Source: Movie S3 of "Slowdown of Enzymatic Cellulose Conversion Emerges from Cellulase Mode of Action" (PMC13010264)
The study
The authors use time-lapse atomic force microscopy (AFM) in liquid, with biochemical assays, to compare how two enzyme systems, dispersed fungal cellulases (Trichoderma reesei) and the bacterial cellulosome (Clostridium thermocellum), act on bacterial cellulose, and how surface height and stiffness relate to reaction rate.

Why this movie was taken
It is one of three cellulase recordings, this one at elevated temperature (35 °C). No living cells are present. A single cellulose fibre unit ("elementary unit") from Komagataeibacter xylinus lies on graphite in buffer; the experiment was started by adding 10 µL of cellulases (100 µg/mL). Single panel: false colour is AFM height, dark blue low to white high, range 20 nm. There is no fluorescent marker. Stated scan area 320 × 280 nm, 2 nm per pixel, about 0.4 frames per min; the displayed area looks cropped and its width differs between the first and last frames. Printed clock (h:min:s) runs from 00:00:00 to 01:25:08. Scale bar 100 nm.

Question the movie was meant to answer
Does the height or shape of the fibre change during exposure to cellulases, and if so where and when?

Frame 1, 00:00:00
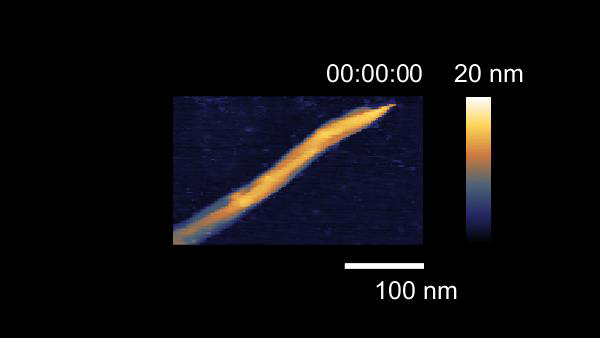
The cellulose fibre is still intact: a continuous bundle about 30–35 nm wide, running from a tapered free tip to where it leaves the scanned area. Its thick part stands roughly 13–14 nm above the graphite. Toward the far end it steps down to 8–10 nm, and since other work on sonicated bacterial cellulose reads such sudden local drops as fibrils that end inside the bundle (PMC8576811), fewer microfibrils probably continue there. *Komagataeibacter* extrudes parallel β-1,4-glucan chains that crystallise, through hydrogen bonding and sheet stacking, into microfibrils and then ribbons. The lengthwise ridges suggest several bundled or slightly twisted microfibrils, although tip broadening exaggerates the width.

*T. reesei* secretes cellulases that work as separate, cooperating proteins. From other work, endoglucanases cut exposed or disordered chains internally, while the cellobiohydrolases Cel7A and Cel6A thread chain ends into tunnels and release cellobiose as they move, Cel7A from reducing and Cel6A from non-reducing ends. Because they need accessible surface chains, digestion could thin the fibre layer by layer, shorten it from the tip, or split it at weak points.

Height over time at 35 °C will test these possibilities. No cellulase can be identified on the fibre here, and the faint specks on the graphite could be protein, debris or noise. This frame is the baseline; its tapered tip and uneven height cannot yet be attributed to digestion.

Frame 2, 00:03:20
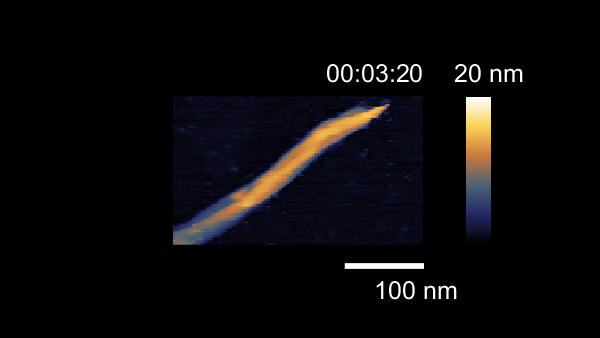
The fibre survives the first three minutes almost unchanged. The whole image reads about 0.7 nm lower, graphite included, so the duller crest and far-end strand are a baseline shift: measured from the graphite, both keep their height to within about half a nanometre. The clearest local loss is on the low flank strand beside the step, which drops by roughly 1–2 nm and leaves a sharper edge against the taller bundle.

The thin free tip also ends roughly 8–9 nm further back while the bend and the step have not moved, so drift of the whole fibre cannot explain it. One frame cannot say whether chains were removed or a thin end bent away from the probe.

Cellobiohydrolases starting from chain ends would probably erode a tip and strand edges first, since chains there have fewer neighbours holding them. In other work, moving Cel7A averages about 3 nm per second but spends most of its bound time static (PMC8390518), so many enzymes and many chains would be needed before the outline recedes. Continued, irreversible retreat would favour digestion; reversal would favour a mobile end.

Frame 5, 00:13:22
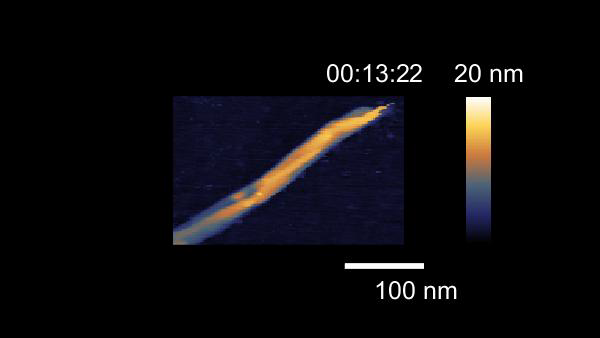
The fibre is losing material locally while its main bundle holds its height, which points to attack at exposed strand ends rather than even thinning. At the step, a short raised piece of strand that adjoined the main bundle is now an island. The gap widens steadily as the bundle's stepped edge recedes roughly 10 nm toward the free tip. The crest beyond the step, toward the far end, also sinks although the graphite looks slightly higher, so a baseline shift does not explain it.

A cut or broken strand there would give cellobiohydrolases chain ends to start from, and removing neighbouring chains from that edge would probably widen the notch; an endoglucanase could have made the first cut, but no enzyme is resolved. Strand peeling or probe-driven displacement remains possible.

The earlier reading of tip retreat now looks weak: the tip reaches at least as far as before. Its taper is slimmer and ragged between scan lines, which may mean loosened, mobile strands as well as loss.

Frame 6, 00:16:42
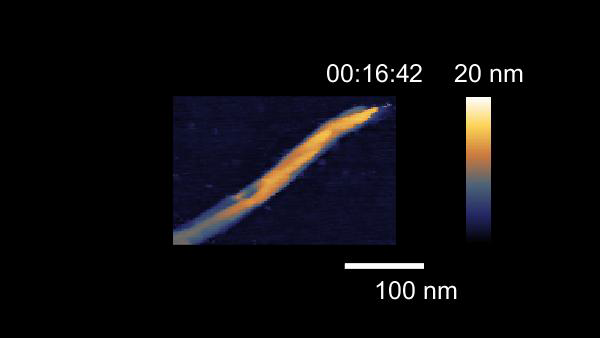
The fibre is losing height at its free tip and around the notch, while the thick bundle between them keeps its height and width, so attack still looks local. The tip's continuous tall part now ends about 10–12 nm further back. Beyond it only broken flecks on single scan lines reach nearly as far as before, over a low remnant. A few loosened strands swinging under the probe would give that pattern, probably after their neighbours were digested or detached, so the tip retreat I called weak regains some support, though bending or probe dragging could still mimic it.

At the notch, the stranded island has shrunk to a low rim and the small high spots beside it are gone. A short fragment with exposed ends would suit cellobiohydrolases, but it could also have been displaced. The notch edge itself barely moves. Toward the far end, the crest sinks further over unchanged graphite, consistent with continued removal of surface chains there; no individual enzyme is resolved.

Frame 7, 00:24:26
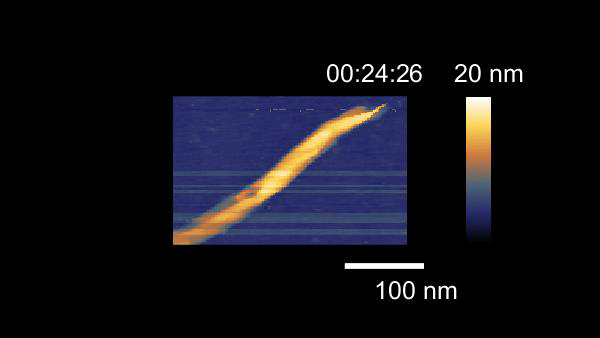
The fibre goes on losing cellulose slowly over these eight minutes, although the image looks brighter. The graphite reads about 3 nm higher, and once that shift is removed most of the crest stands roughly 0.5–1 nm lower than before, the far-end strand about 0.5 nm lower, and the apparent volume is down by about 8%. The main bundle keeps its course and nearly all its width, so this is gentle surface loss, as expected if cellobiohydrolases take off a layer or two of exposed chains.

At the notch, the gap looks smaller because its surroundings sink, not because it closes: the stranded rim drops from about 7 to under 6 nm above graphite and the facing edge of the bundle drops too, while the gap floor changes little. Regrowth is in any case impossible without cellulose synthase.

The free tip shows a thin, continuous strand about 8–10 nm beyond where its tall part ended before, so my reading of that retreat as probable digestion was premature. The strand more likely moved or was dragged by the probe, then became traceable again. The tip still forms a narrow spike beside a blunt, lower shoulder, as if strands there are unequal in length or separating. Cellobiohydrolases working from chain ends could probably produce this, but so could loosening alone.

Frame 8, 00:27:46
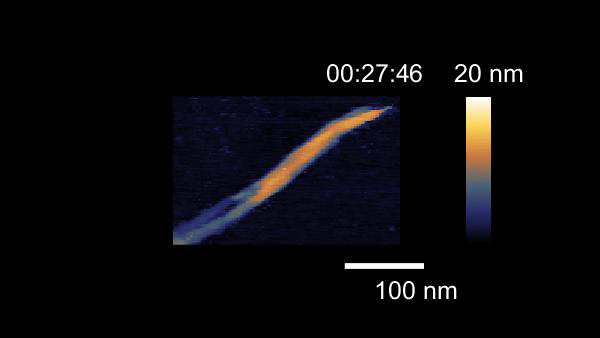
The fibre loses a strand from the middle of its far-end half, while the thick bundle is largely spared. Between these two frames the centre of that half drops by 4–6 nm, from about 6–8 to 2 nm above graphite, opening a groove that runs from the notch some 60 nm toward the far end and leaves two lower strands on either side, the taller about 6–7 nm high. The thick bundle falls by only a few tenths of a nanometre once the roughly 3.5 nm lower graphite reading is allowed for.

A groove this deep is many chain layers, removed along a strip that is long and narrow, so a whole microfibril has probably gone rather than a uniform skin. Other AFM work describes *T. reesei* cellulases in this way, taking individual surface fibrils off lengthwise while the rest of the fibre holds (PMC8576811). Cellobiohydrolases running along one microfibril from the broken end at the notch would give that pattern. A strand detaching whole or spreading sideways could also do so, and no enzyme is resolved.

The sunken notch surroundings noted before now look like the start of this loss. The tip keeps a thin low extension without net retreat, so end-on shortening is not dominant here.

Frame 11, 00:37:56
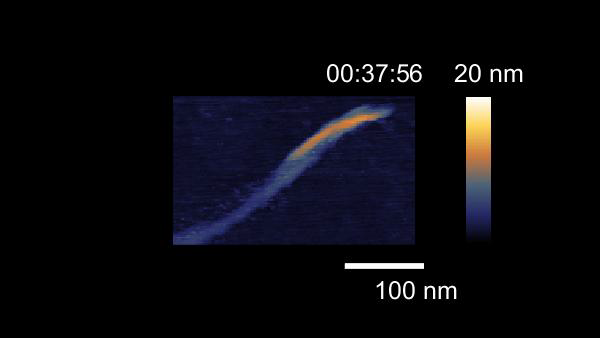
The thick bundle, spared until now, is being consumed in the fastest loss so far: the fibre gives up nearly half of its remaining apparent volume in ten minutes. Its tall crest now starts roughly 70 nm closer to the free tip, and the stretch left behind has dropped from 11–12 nm to about 4–5 nm above graphite. This was not steady erosion from the step: by 00:31:06 a dip about 2 nm deep had opened within the bundle, isolating a tall block beside the step, and that block had lost another 4–5 nm by 00:34:26. The new edge then slowed.

The rest of the crest is not spared either. It narrows to roughly two thirds of its width or less, sinks from about 12 to 9–10 nm along much of its length, and its tall end draws back about 12 nm from the free tip.

An internal weak point, perhaps nicked by an endoglucanase, probably gave cellobiohydrolases new chain ends; earlier AFM work also saw fibril removal often start at internal defects rather than at accessible ends (PMC8576811). A loosened microfibril detaching whole would also fit such quick loss.

Toward the far end, the taller strand had already fallen to about 3 nm by 00:31:06, and only one low, narrow strand remains. The tip's low extension persists, so digestion is thinning the fibre more than shortening it.

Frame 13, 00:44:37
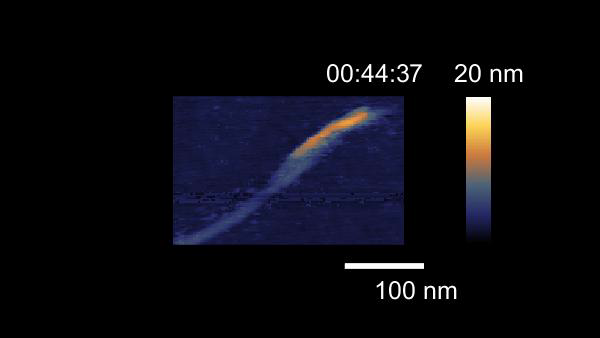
The thick bundle is now losing cellulose from its free-tip end as well, while the step left by the earlier collapse has nearly stalled, moving only about 5 nm. By 00:41:17 the tall crest ended roughly 10–15 nm further back, and it then moved only a few nanometres. Its narrow spike is gone, leaving a blunt end beside the low shoulder. The low strand beyond still reaches about as far as before but is fainter, although the graphite reads slightly higher, so the top layers went first. That baseline rise accounts for the crest's apparent gain in height.

Cellobiohydrolases probably stripped exposed chains from the spike until they reached a better-packed core, where chains are harder to lift. The crest's end also lies closer to the shoulder, so a loose strand bending sideways or detaching could explain part of this.

Beyond the step, the collapsed stretch thins by about another nanometre relative to the graphite, whereas the far-end strand stays at roughly 3.3 nm. The remaining loss is therefore concentrated in what is left of the thick bundle, and that strand is either hard to reach or already down to well-held layers.

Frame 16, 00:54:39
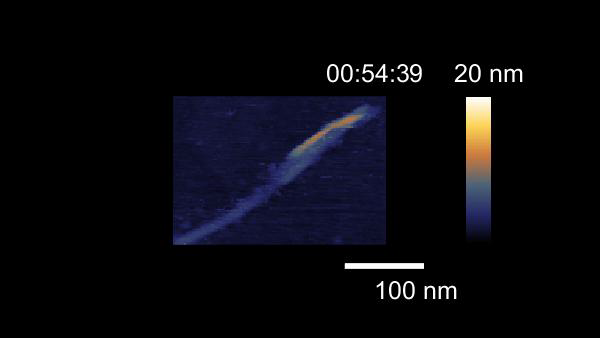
The thick bundle is now being narrowed from its flank: its tall crest shrinks from about 10–12 nm to 5–8 nm wide, while its edge at the step moves only a few nanometres. The narrowing was already clear by 00:47:58, when the graphite reading had not changed; the later fall of about 0.6 nm explains only part of the final thinning, because the crest also sinks 1–2 nm, most toward the tip. Where crest has gone, a low shelf remains, level with the collapsed stretch.

Cellobiohydrolases probably strip chains along the crest's exposed side, so the remaining ridge gets slimmer without shortening from the step. A loosened microfibril sliding down onto the shelf could look similar.

At the free end, the crest resumes its retreat after 00:47:58, by roughly 10–15 nm, so the halt I noted was temporary. The low strand beyond mostly vanished by 00:47:58, though loose flecks and later cropping leave its fate uncertain.

A neck also forms where the stepped end of the thick bundle used to stand, some 25–30 nm tipward of the early notch: the ribbon there falls from about 3 nm to under 2 nm by 00:51:18, thinner than on either side. From 00:51:18 a fuzzy bulge grows beside the collapsed stretch next to it, perhaps a frayed strand or bound protein.

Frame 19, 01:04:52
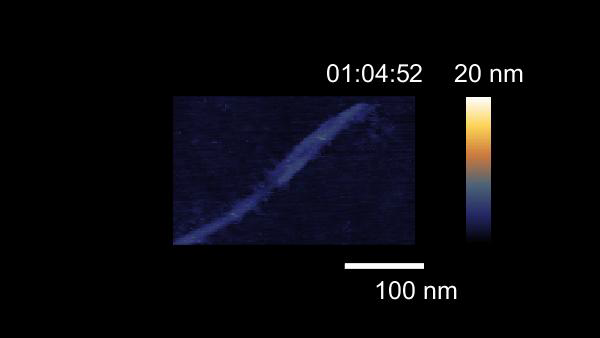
The thick bundle now loses the last of its tall crest, leaving a low ribbon of cellulose about 4 nm high. By 00:57:59 the crest had lost about 40 nm from its free-tip end while its edge at the step stayed nearly fixed. It then barely shortened until 01:01:31, and the remaining 55 nm or so disappeared by 01:04:52. The graphite reads only about 0.6 nm lower at the end, too little to explain a drop of roughly 3–4 nm.

The crest thus goes mainly from its free-tip end, whereas the earlier collapse ran from the step toward the tip. In other work, neighbouring fibrils of one bundle are stripped in opposite directions because they are packed in opposite orientations (PMC8576811), which could apply here.

Once narrowed, the ridge probably had few neighbouring chains holding it, so cellobiohydrolases working in parallel from its exposed end could clear it quickly. The pause followed by abrupt loss would also suit the last strip detaching whole, and one missing frame interval cannot separate these.

The underlying shelf keeps its reach and loses only a few nanometres of width, so layers come off the top before the outline recedes. Low specks beside the tip could be frayed strands, fragments or protein; earlier cropping hides when most appeared. The fuzzy bulge has faded to about half, suggesting loosely held material.

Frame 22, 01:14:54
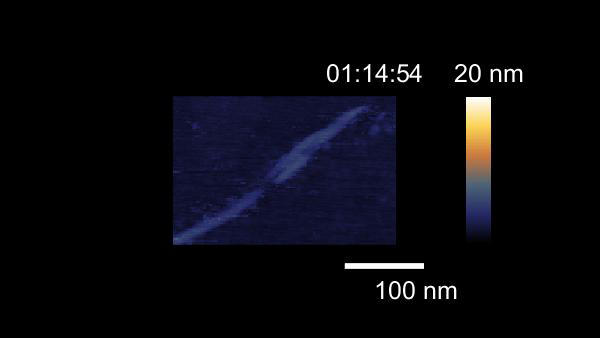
The remaining low ribbon is now losing width, and the fibre is nearly severed. Up to 01:11:33 its outline and apparent volume change little, the longest pause so far; by 01:14:54 the half nearest the free tip has slimmed from roughly 17 to 9 nm, losing its flank on the side facing the specks, while its end stays at about the same reach. The slightly higher graphite reading cannot narrow the outline like this.

With no overlying crest, the side strand was probably exposed to cellobiohydrolases, and stripping it lengthwise would take width rather than length. Loss within one frame interval would also fit a loosened strip detaching or being pushed aside by the probe.

The neck keeps thinning, from about 1.4 nm to 1 nm by 01:11:33 and then to roughly 0.5 nm over some 15 nm of length. It lies about 25–30 nm tipward of the original notch, where the thick bundle's stepped end stood until it collapsed, so it is that collapse site rather than the first notch that is giving way. Half a nanometre is about one sheet of chains and close to the graphite noise, so whether the fibre is cut through cannot be told. The specks beside the tip are now rounder; fragments and adsorbed protein remain indistinguishable.

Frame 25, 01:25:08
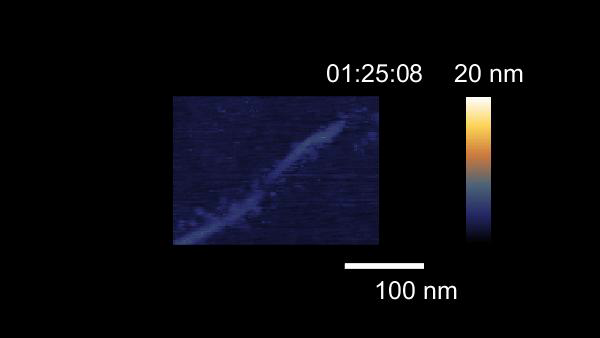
The fibre now shortens from its free tip as well as thinning, and what remains looks frayed. Its continuous raised end recedes roughly 30–35 nm, mostly by 01:21:48, leaving only broken, low patches. The specks nearby shift much less, so drift alone is an unlikely cause. With the overlying layers gone, the tip probably had few chains left, so cellobiohydrolases working from the ends could now shorten the outline; a detached or mobile strand could also contribute.

On the tip side of the neck, one of the ribbon's two strands drops from about 2.7 to 1 nm by 01:18:14, and its fuzzy remains largely clear by the end, while its neighbour stays at 2–3 nm. Strands are thus still removed one at a time.

The neck stays within about 0.3–0.7 nm of the graphite, with a few low patches around it, so a last sheet of chains may or may not still bridge it.

Beyond the neck, the far-end strand keeps the height of about 3.3 nm it has had since 00:37:56. Low patches spread along its flank by 01:21:48, perhaps loosened cellulose or adsorbed protein. After 85 minutes a thin, uneven residue remains, losing material only on its free-tip side.

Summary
*Komagataeibacter* cellulose is a bundle of crystalline microfibrils. *T. reesei* cellulases attack it as separate proteins: from other work, endoglucanases cut chains internally and cellobiohydrolases strip chains from their ends, removing surface fibrils lengthwise (PMC8576811). No enzyme is resolved here, so this mechanism is inferred.

The fibre starts 13–14 nm above graphite in its thick part and 8–10 nm toward the far end. It loses height slowly, clearest beside a notch by 00:13:22; then a 4–6 nm deep groove opens along the far-end half by 00:27:46. By 00:37:56 about 70 nm of the thick bundle has fallen from 11–12 to 4–5 nm, after a dip opens inside it, and the far-end half is one 3 nm strand. The remaining crest narrows from its flank by 00:54:39, shortens from the free-tip end, and vanishes between 01:01:31 and 01:04:52, leaving a ribbon about 4 nm high. That ribbon loses width by 01:14:54 and nearly disappears at a neck, and its free tip retreats about 30–35 nm by the end. Cellulose thus left mostly from the top, strand by strand, at an uneven pace: about 70% of the apparent volume remains at 00:27:46, 38% at 00:37:56, 19% at 01:04:52 and 13% at 01:25:08 (probe broadening inflates all of these).

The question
Yes: both height and shape change, and the movie shows this clearly. The fibre falls from 8–14 nm to 2–4 nm above graphite (00:00:00 versus 01:25:08), with baseline shifts already subtracted. Loss is uneven: the notch and far-end half first (00:13:22–00:31:06), then the thick bundle (00:27:46–00:37:56), its crest (00:37:56–01:04:52), and finally width and the free tip (01:14:54–01:25:08). The neck thins from about 00:44:37 where the thick bundle's stepped end had stood; whether it is cut through is unclear. Early tip changes were ambiguous. The cause is answered only partly: digestion is the likeliest explanation, but this movie has no enzyme-free control, and strand detachment or probe damage could contribute. Earlier work on such fibres saw no probe-moved fibrils without active enzyme (PMC8576811), which supports digestion. One fibre cannot establish a temperature effect.

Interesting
First, loss runs in opposite directions at different times: the early collapse moves from the step toward the free tip, but from 00:37:56 the step edge nearly stalls while the crest goes from its flank and free-tip end. In earlier work each fibril was stripped one way, neighbours often oppositely, even without Cel6A, so fibril orientation sets the direction (PMC8576811). The two directions are well supported here, orientation as their cause only moderately. Test with purified Cel7A plus an endoglucanase on fibres with labelled reducing ends.

Second, tall segments drop within one frame interval (00:31:06–00:34:26 and 01:01:31–01:04:52). Undercut microfibrils may detach whole, releasing insoluble fragments rather than sugar. Moderate confidence in abrupt loss, low in detachment. Test with faster AFM, variable probe force and an enzyme-free control, and measure fragments alongside cellobiose in bulk digests.

Third, the far-end strand stays at about 3.3 nm from 00:37:56 to the end while the tip half keeps shrinking, and low patches gather beside it by 01:21:48. Graphite may hold and shield the last chain layers, or adsorbed protein may crowd them. High confidence that it persists, low in why. Compare another support, add fresh or catalytically inactive enzyme, and use labelled cellulase to separate protein from cellulose.

